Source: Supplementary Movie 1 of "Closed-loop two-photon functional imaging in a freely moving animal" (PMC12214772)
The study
The authors build a two-photon microscope that tracks one neuron in real time, so that a surrounding volume of the nervous system can be imaged in unrestrained Drosophila larvae.

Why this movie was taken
It is a test recording of segmentally repeated interneurons of the ventral nerve cord (VNC) in a freely crawling second-instar larva. R36G02-Gal4 (A27h, M and some other neurons) drives GCaMP6f (calcium sensor) and mCherry (calcium-insensitive reference). Left: infrared image of the larva, shifted to add back stage motion; pink dots mark an approximate tracked location; the white square on the body is a laser artifact; a text label gives the behaviour; scale bar 1 mm. Right: projections of the VNC after registration and intensity correction, GCaMP6f above (dark blue to yellow, 0-1.0 MHz photon rate), mCherry below (black to pale yellow, 0-4.2 MHz), each with a main view and two side views; scale bar 50 µm. Which end of the VNC is anterior is not labelled. Time step about 94 ms; printed clock 3995.4 to 4255.1 s.

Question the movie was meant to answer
How does fluorescence in each channel vary over space and time across the VNC, and does it relate to the larva's behaviour?

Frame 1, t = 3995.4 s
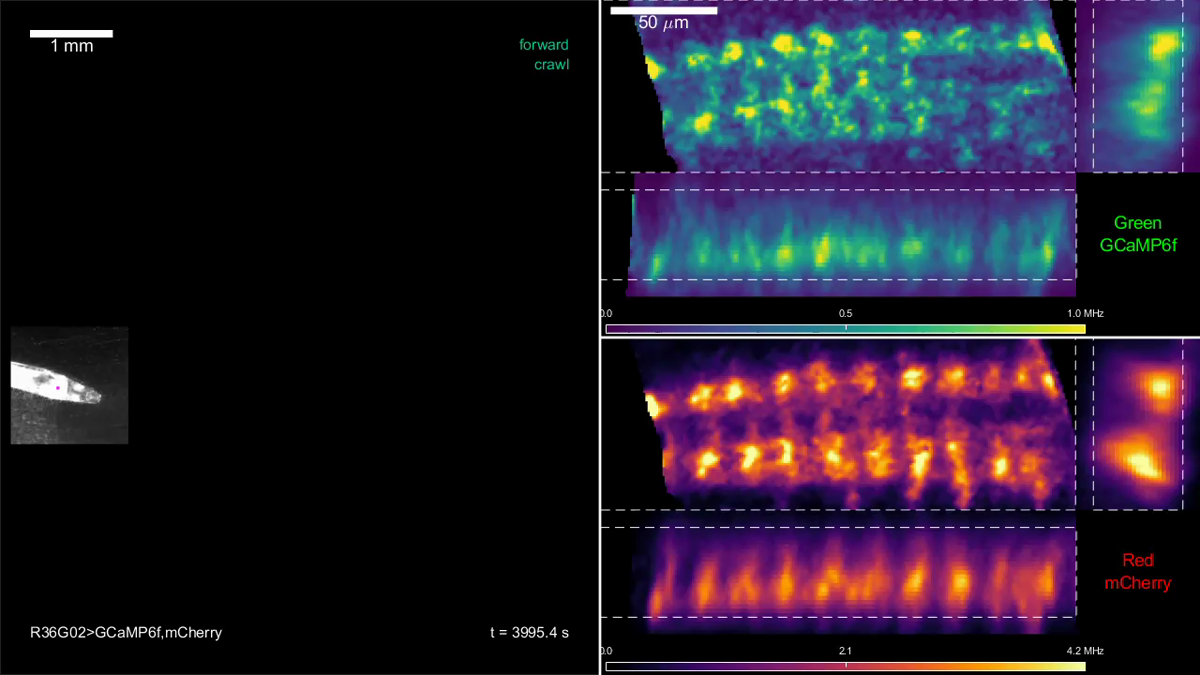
The ventral nerve cord (VNC) of this larva is a chain of repeated segmental circuits, and R36G02 labels a small set of their interneurons. One of them, A27h, is known from earlier work to be an excitatory premotor cell active in forward crawling: it excites motor neurons in its own segment and recruits inhibition in the segment ahead, helping time a contraction wave that travels from tail to head. GCaMP6f brightens when calcium rises in active cells; mCherry in the same cells reports how much labelled tissue is present and how well motion is corrected. The test is whether calcium changes along the cord without matching mCherry changes, and whether they follow behaviour.

The larva is scored as crawling forward. Its mCherry shows paired, regularly spaced clusters on both sides of the midline, the segmental repeat itself. GCaMP6f follows much of this pattern, so part of its brightness probably reflects expression. Yet it is relatively weak in one third of the cord, especially on one side, where mCherry clusters remain strong, so calcium may be lower there. No segment stands far above the others. A single frame cannot separate a passing wave from resting differences, nor show its direction.

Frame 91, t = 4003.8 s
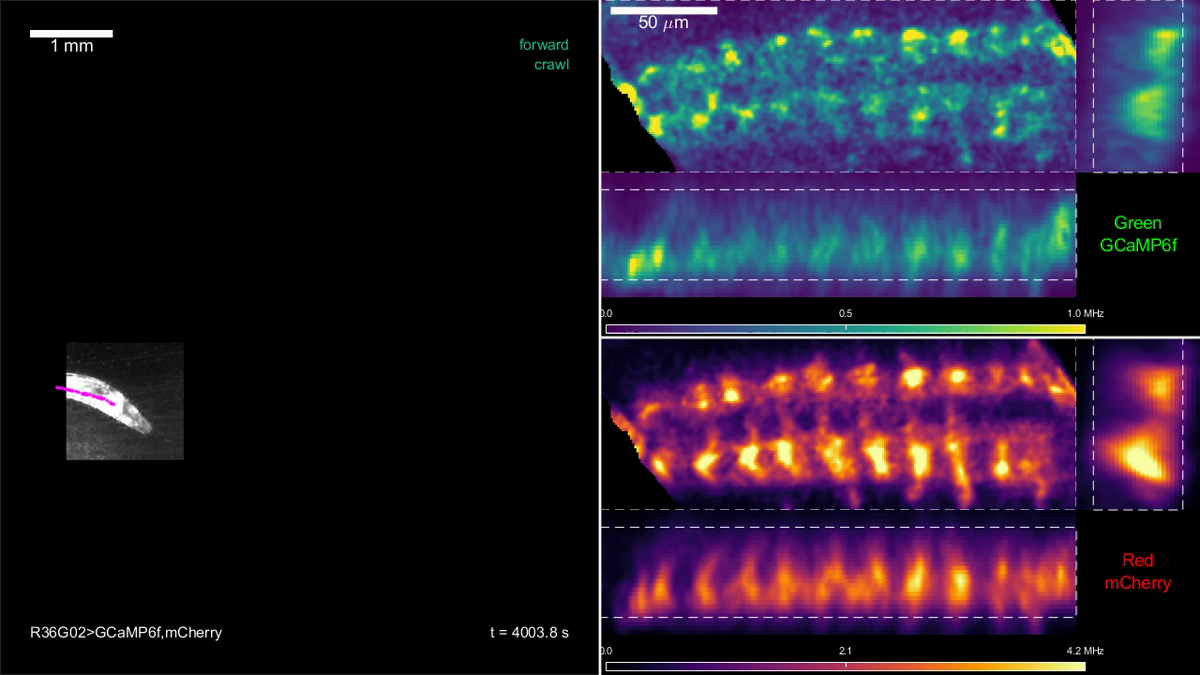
The R36G02 interneurons pass one calcium wave after another along the cord while the larva crawls forward, each starting at the end where the two rows converge. That end is probably posterior, so the waves run tail to head, as forward crawling requires. The mid-cord elevation present at the start reaches the opposite end within about 1 s. The next wave lights the neuropil between the rows near the converging end at 3997.3 s, lies mid-cord at 3997.7 s and is in the far third by 3998.2 s. Waves cross mid-cord about every 2.3 s, and by 4003.8 s another is starting. The third that looked weak at first was simply ahead of a wave.

mCherry keeps nearly the same segmental pattern throughout, so motion or expression cannot explain a peak that moves. The larva advances roughly 0.7 mm, about 0.2 mm per wave, along a gently curving path. The order matches recordings of neighbouring A27h cells in crawling larvae, where the more posterior cell leads [PMC10303936]. M and other labelled cells may contribute too.

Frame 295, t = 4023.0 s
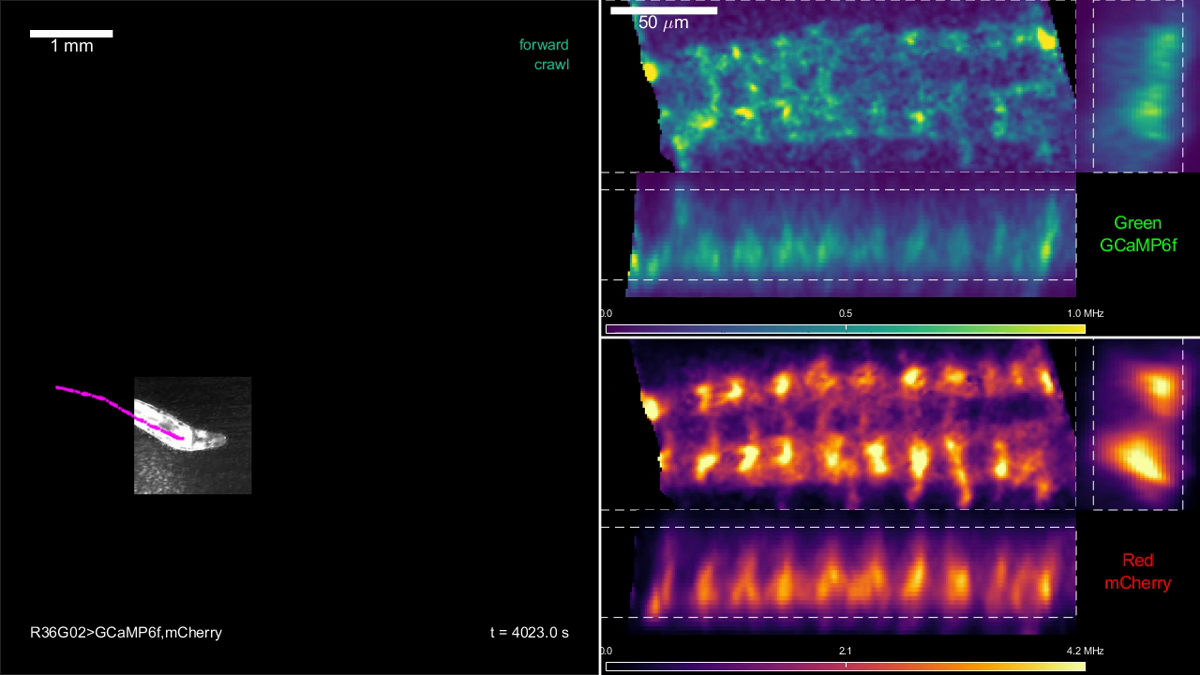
The R36G02 interneurons stop producing waves when the larva stops crawling and resume when it restarts, the clearest link to behaviour so far. The larva first advances about 0.8 mm while five more calcium waves run from the converging, probably posterior, end to the other, one about every 1.8 s. From 4013.2 s no behaviour is scored and the head is short and blunt. For nearly 9 s no wave appears and GCaMP6f sinks along the cord, leaving dim spots on the mCherry clusters, probably baseline calcium and expression. Only some segments near the probable anterior stay raised until about 4015 s, perhaps linked to the drawn-in head.

Forward crawl is scored again from 4022.1 s, and at about 4022.6 s calcium rises first at the probable posterior. By 4023.0 s the head is extended and a new wave is under way.

mCherry barely changes, and the recovery argues against bleaching. Probably the wave-generating circuit stopped driving A27h and its labelled neighbours, although reduced feedback from body-stretch sensors could contribute.

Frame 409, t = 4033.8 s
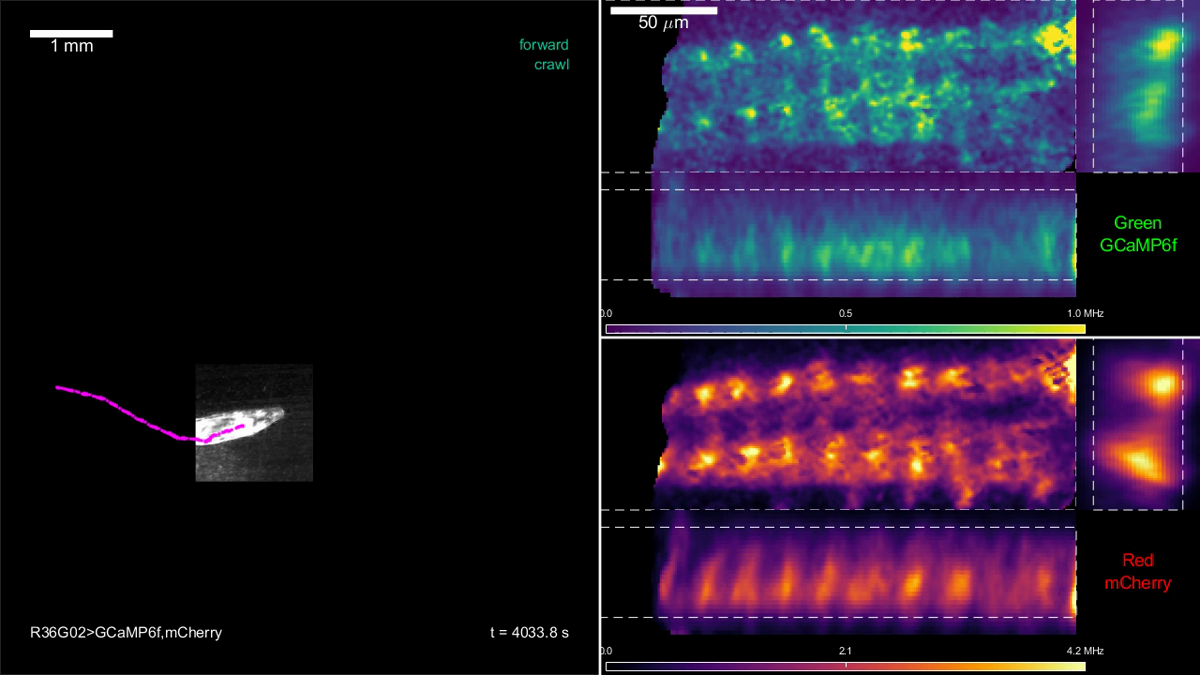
The larva redirects its crawl, and one forward calcium wave falters as it does so. Waves cross the R36G02 interneurons at 4023.3 and 4024.9 s, running from the probable posterior to the anterior. The next starts at 4026.3 s, lighting the neuropil between the rows, but its neuropil signal weakens by 4027.3 s before it reaches mid-cord, just as scoring lapses and the head and front body bend sharply to one side. Some clusters nearer the head brighten mainly in one row at about 4028 s without a clear travelling front. That could be turn-related activity or a weak remnant of the wave, as poorer mCherry there limits the reading.

The interruption is brief. From 4029.1 s a new wave starts posteriorly, and waves cross mid-cord at 4029.6, 4031.4 and 4033.4 s as the rest of the body follows the new heading and straightens, for a total advance of roughly 0.8 mm. mCherry shows no moving rise, so these are calcium waves. The gap between full waves, 4.7 s instead of about 2 s, suggests that bending interrupts the wave generator for roughly one cycle. The bright outer corner appears in both channels and is probably an edge artifact.

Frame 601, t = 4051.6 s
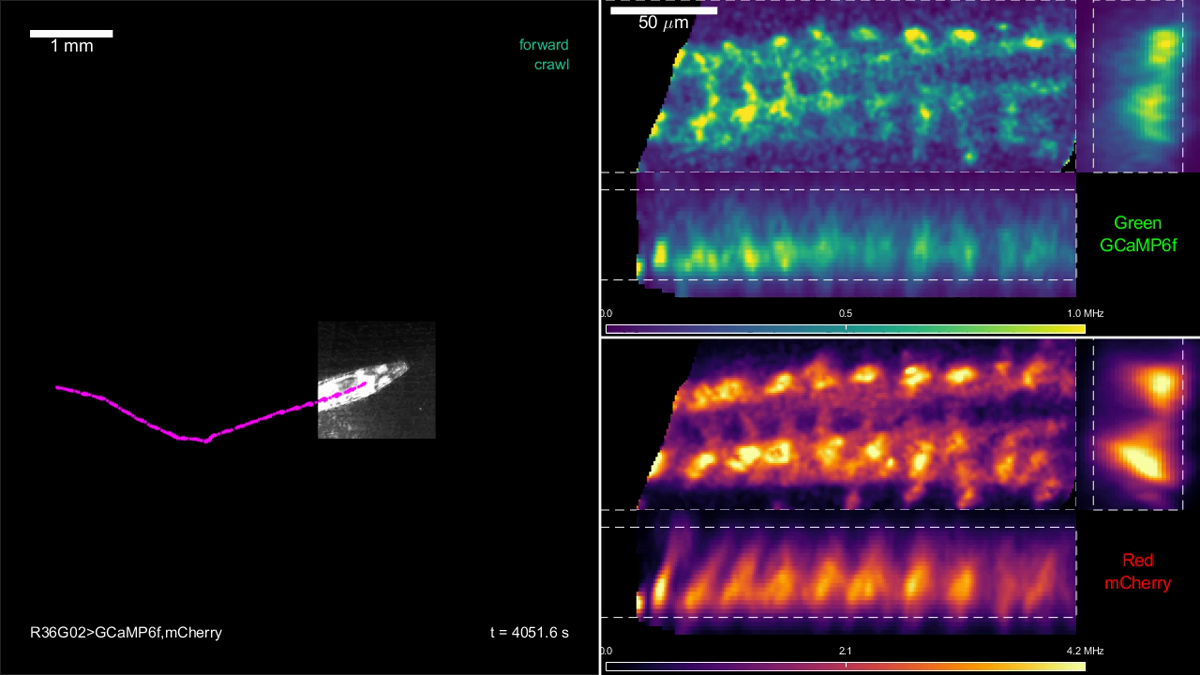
The larva makes an uninterrupted forward run, and its R36G02 interneurons carry one tail-to-head calcium wave per stride. It advances about 1.6 mm on a nearly straight path, with no bend or pause, while eight waves cross mid-cord, first about 2 s apart and then nearly 2.5 s apart. That is roughly 0.2 mm per wave. Each wave starts at the end where the rows converge, crosses four to five segments in about 0.8 s and fades at the other end. The whole cord dims briefly between waves, so low calcium alone does not mean the larva has stopped.

By 4051.6 s the next wave is starting in the third opposite the bright outer corner. There GCaMP6f forms rungs between the lateral rows, probably active neurites crossing the neuropil. mCherry has faint bridges at the same places, but they stay nearly constant while the rungs come and go, so the change is calcium and not structure. The nearby mCherry clusters brighten somewhat, so imperfect correction may add to the signal at the outer edge.

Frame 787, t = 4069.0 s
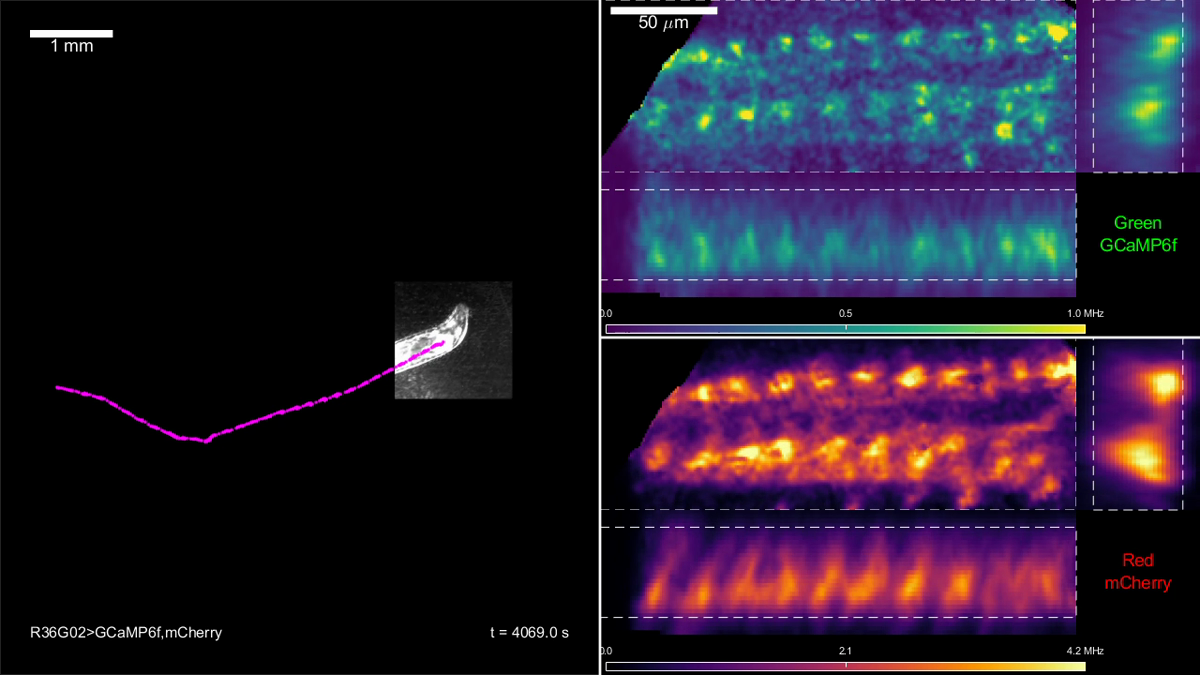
The labelled interneurons send seven more calcium waves tail to head as the larva crawls about 1.1 mm, and the last finishes as the head begins to bend. Waves cross mid-cord at 4051.9, 4054.2, 4056.5, 4059.0, 4061.4, 4064.0 and 4066.9 s, so the interval lengthens from 2.3 to 2.9 s and each wave brings about 0.15 mm of advance. Each lights the neuropil rungs near the probable posterior, then mid-cord, then the anterior third. mCherry keeps its pattern, with no moving rise, so these are calcium waves.

Scoring lapses at 4068.0 s, when the last wave reaches the anterior third. By 4069.0 s the head is bent sharply, the rungs are gone and calcium is moderate on the clusters. This gap is about as long as those between ordinary waves, so it does not show that wave drive has stopped. The cluster near the anterior end that brightens on one side comes where and when the wave arrives, so it is probably the wave's leading end and not turn-related activity. The brighter outer corner appears in both channels and is probably an edge artifact.

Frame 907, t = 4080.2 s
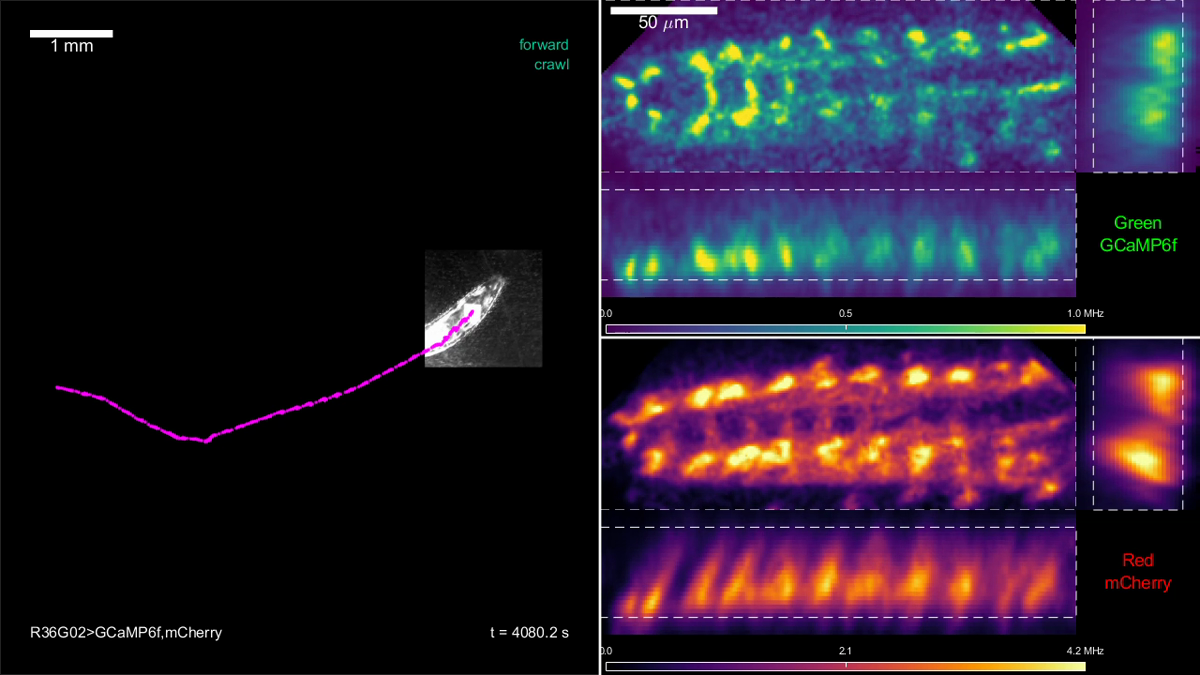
The larva turns its head bend into a new crawl heading almost without interrupting its wave rhythm. Forward crawl is scored again from 4069.4 s, and a wave crosses mid-cord in the R36G02 interneurons at 4070.1 s, only 3.2 s after the previous one. The body straightens along the new heading and the larva advances about 0.5 mm.

The wave of 4076 s shows the path clearly: calcium lights the first rung at 4076.0 s, three rungs at 4076.5 s, mid-cord by 4077.4 s and the far third by 4077.9 s. The next starts at the very tip at 4079.2 s, and rungs again link the rows by 4080.2 s. The rows converge at this end and forward waves start there, so it is almost certainly the posterior tip, and the waves run tail to head. They come every 3.3 to 3.9 s, slower than earlier in the crawl.

mCherry keeps only its faint constant bridges, so the moving rungs report calcium. At 4074.6 and 4077.9 s the anterior part of the wave is stronger in one row. It recurs in successive waves as the body straightens, so turning need not cause it.

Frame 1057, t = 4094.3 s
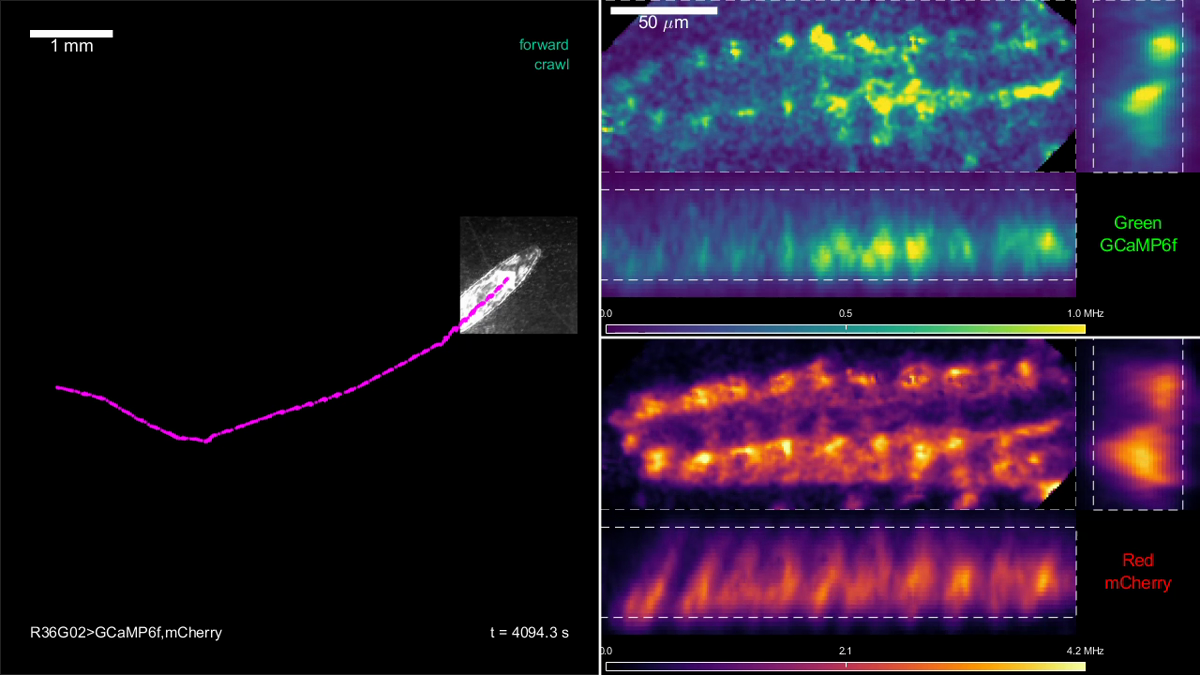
The R36G02 interneurons keep sending calcium waves tail to head while the larva crawls forward about 0.6 mm on a nearly straight path, so turning is not needed for the rhythm. Waves cross mid-cord at 4080.7, 4084.3, 4087.5, 4090.5 and 4093.5 s, every 3.0 to 3.6 s. Each begins as posterior rungs, moves through the mid-cord neuropil beside the rows and ends beyond mid-cord, covering four to five segments in about 1.3 s. Waves and strides are locked one to one: the cord is carried forward in steps of about 0.15 mm, fastest as each wave reaches the anterior segments and slowest while it crosses mid-cord. This fits a contraction wave that pulls the front of the body forward as it arrives there.

The mid-cord rise is strong evidence for calcium, because mCherry there is patchier and no brighter. Posterior mCherry dims somewhat as GCaMP6f falls, so tissue motion or imperfect correction may exaggerate that part of the swing, though it cannot create a peak that travels.

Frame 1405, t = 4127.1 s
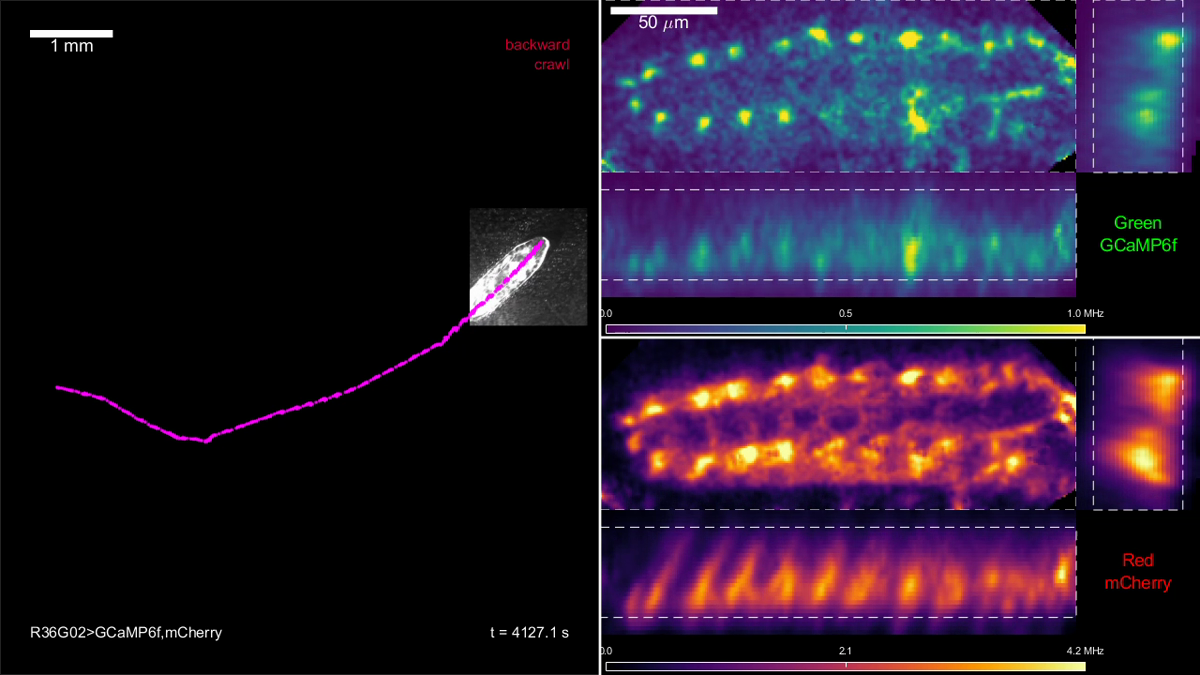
The larva reverses, and the calcium wave in its R36G02 interneurons reverses with it. Four more tail-to-head waves, the last crossing mid-cord at 4107.4 s, carry it about 0.6 mm forward. From 4110.2 s scoring lapses, the rungs vanish and no wave appears for about 5 s. Backward crawl is scored at 4115.3 s, exactly when calcium rises at the probable anterior. The peak then steps toward the tail, mid-cord by 4116.7 s and the posterior third by 4117.7 s, and a second such wave crosses at 4123.7 s. The larva backs up roughly 0.4 mm by 4127.1 s.

mCherry does not show the moving peak, so these are head-to-tail calcium waves. They recruit a different pattern: the outer cell bodies rise most, usually more in one row, and the posterior rungs stay weak. At 4127.1 s one segment beyond mid-cord is bright without an equally bright mCherry counterpart, but nothing travels from it yet.

In other work, A27h is active in forward but not backward waves [PMC4829418], so M or other labelled cells probably carry these. The signal at the anterior edge is less certain, because mCherry also brightens there.

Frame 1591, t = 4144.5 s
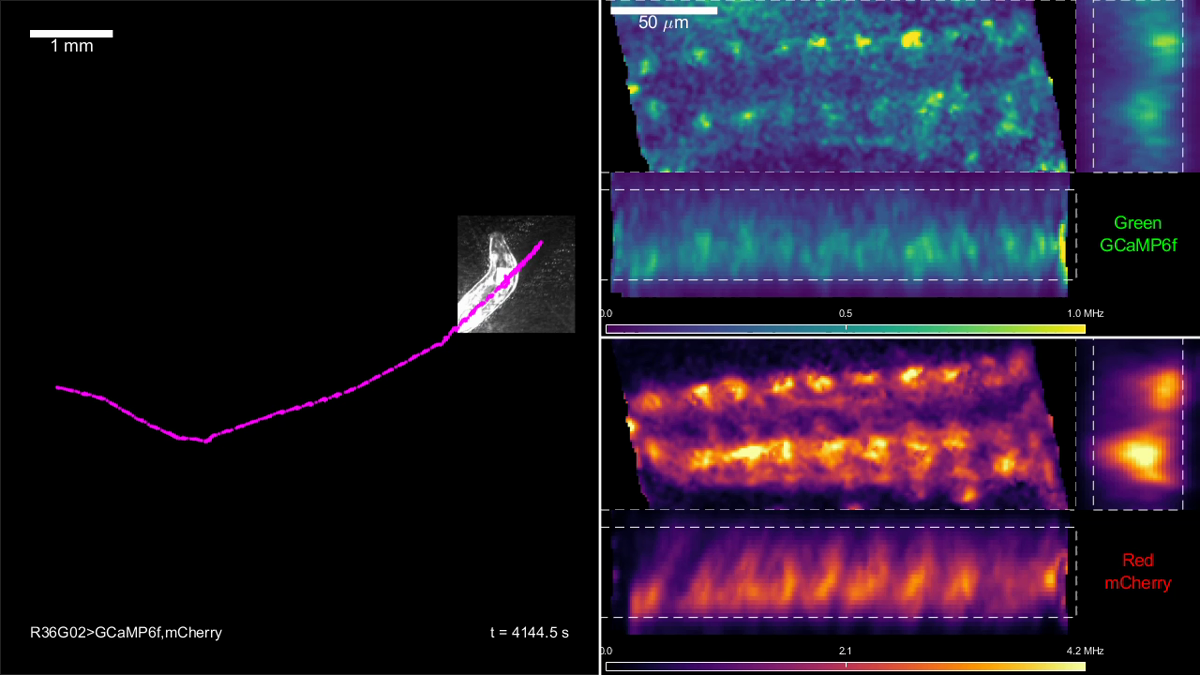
Two more head-to-tail calcium waves run through the R36G02 interneurons during backing, then stop as the larva starts a head bend. The first enters the anterior segments at about 4129 s, crosses mid-cord at 4130.7 s and has left the posterior third by about 4132.7 s. The second crosses at 4136.8 s and is gone by 4138.8 s. They follow the earlier backward waves at intervals of 6 to 7 s, and retreat is fastest about 2 s after each crosses mid-cord, for a net roughly 0.2 mm. mCherry blurs as each wave enters but shows no moving rise, so these are calcium waves. Posterior rungs stay weak, supporting a distinct backward pattern probably carried by M or other labelled cells. The rise is about half again as large in one row, with a longitudinal neurite running toward the anterior. Stronger mCherry in that row accounts for part of this.

From 4141.1 s backward crawl is no longer scored and the head swings aside. By 4144.5 s calcium is modest and no wave has followed, so wave drive has probably stopped. The cord's ends are now partly cropped and mCherry detail is poorer, so activity there is uncertain.

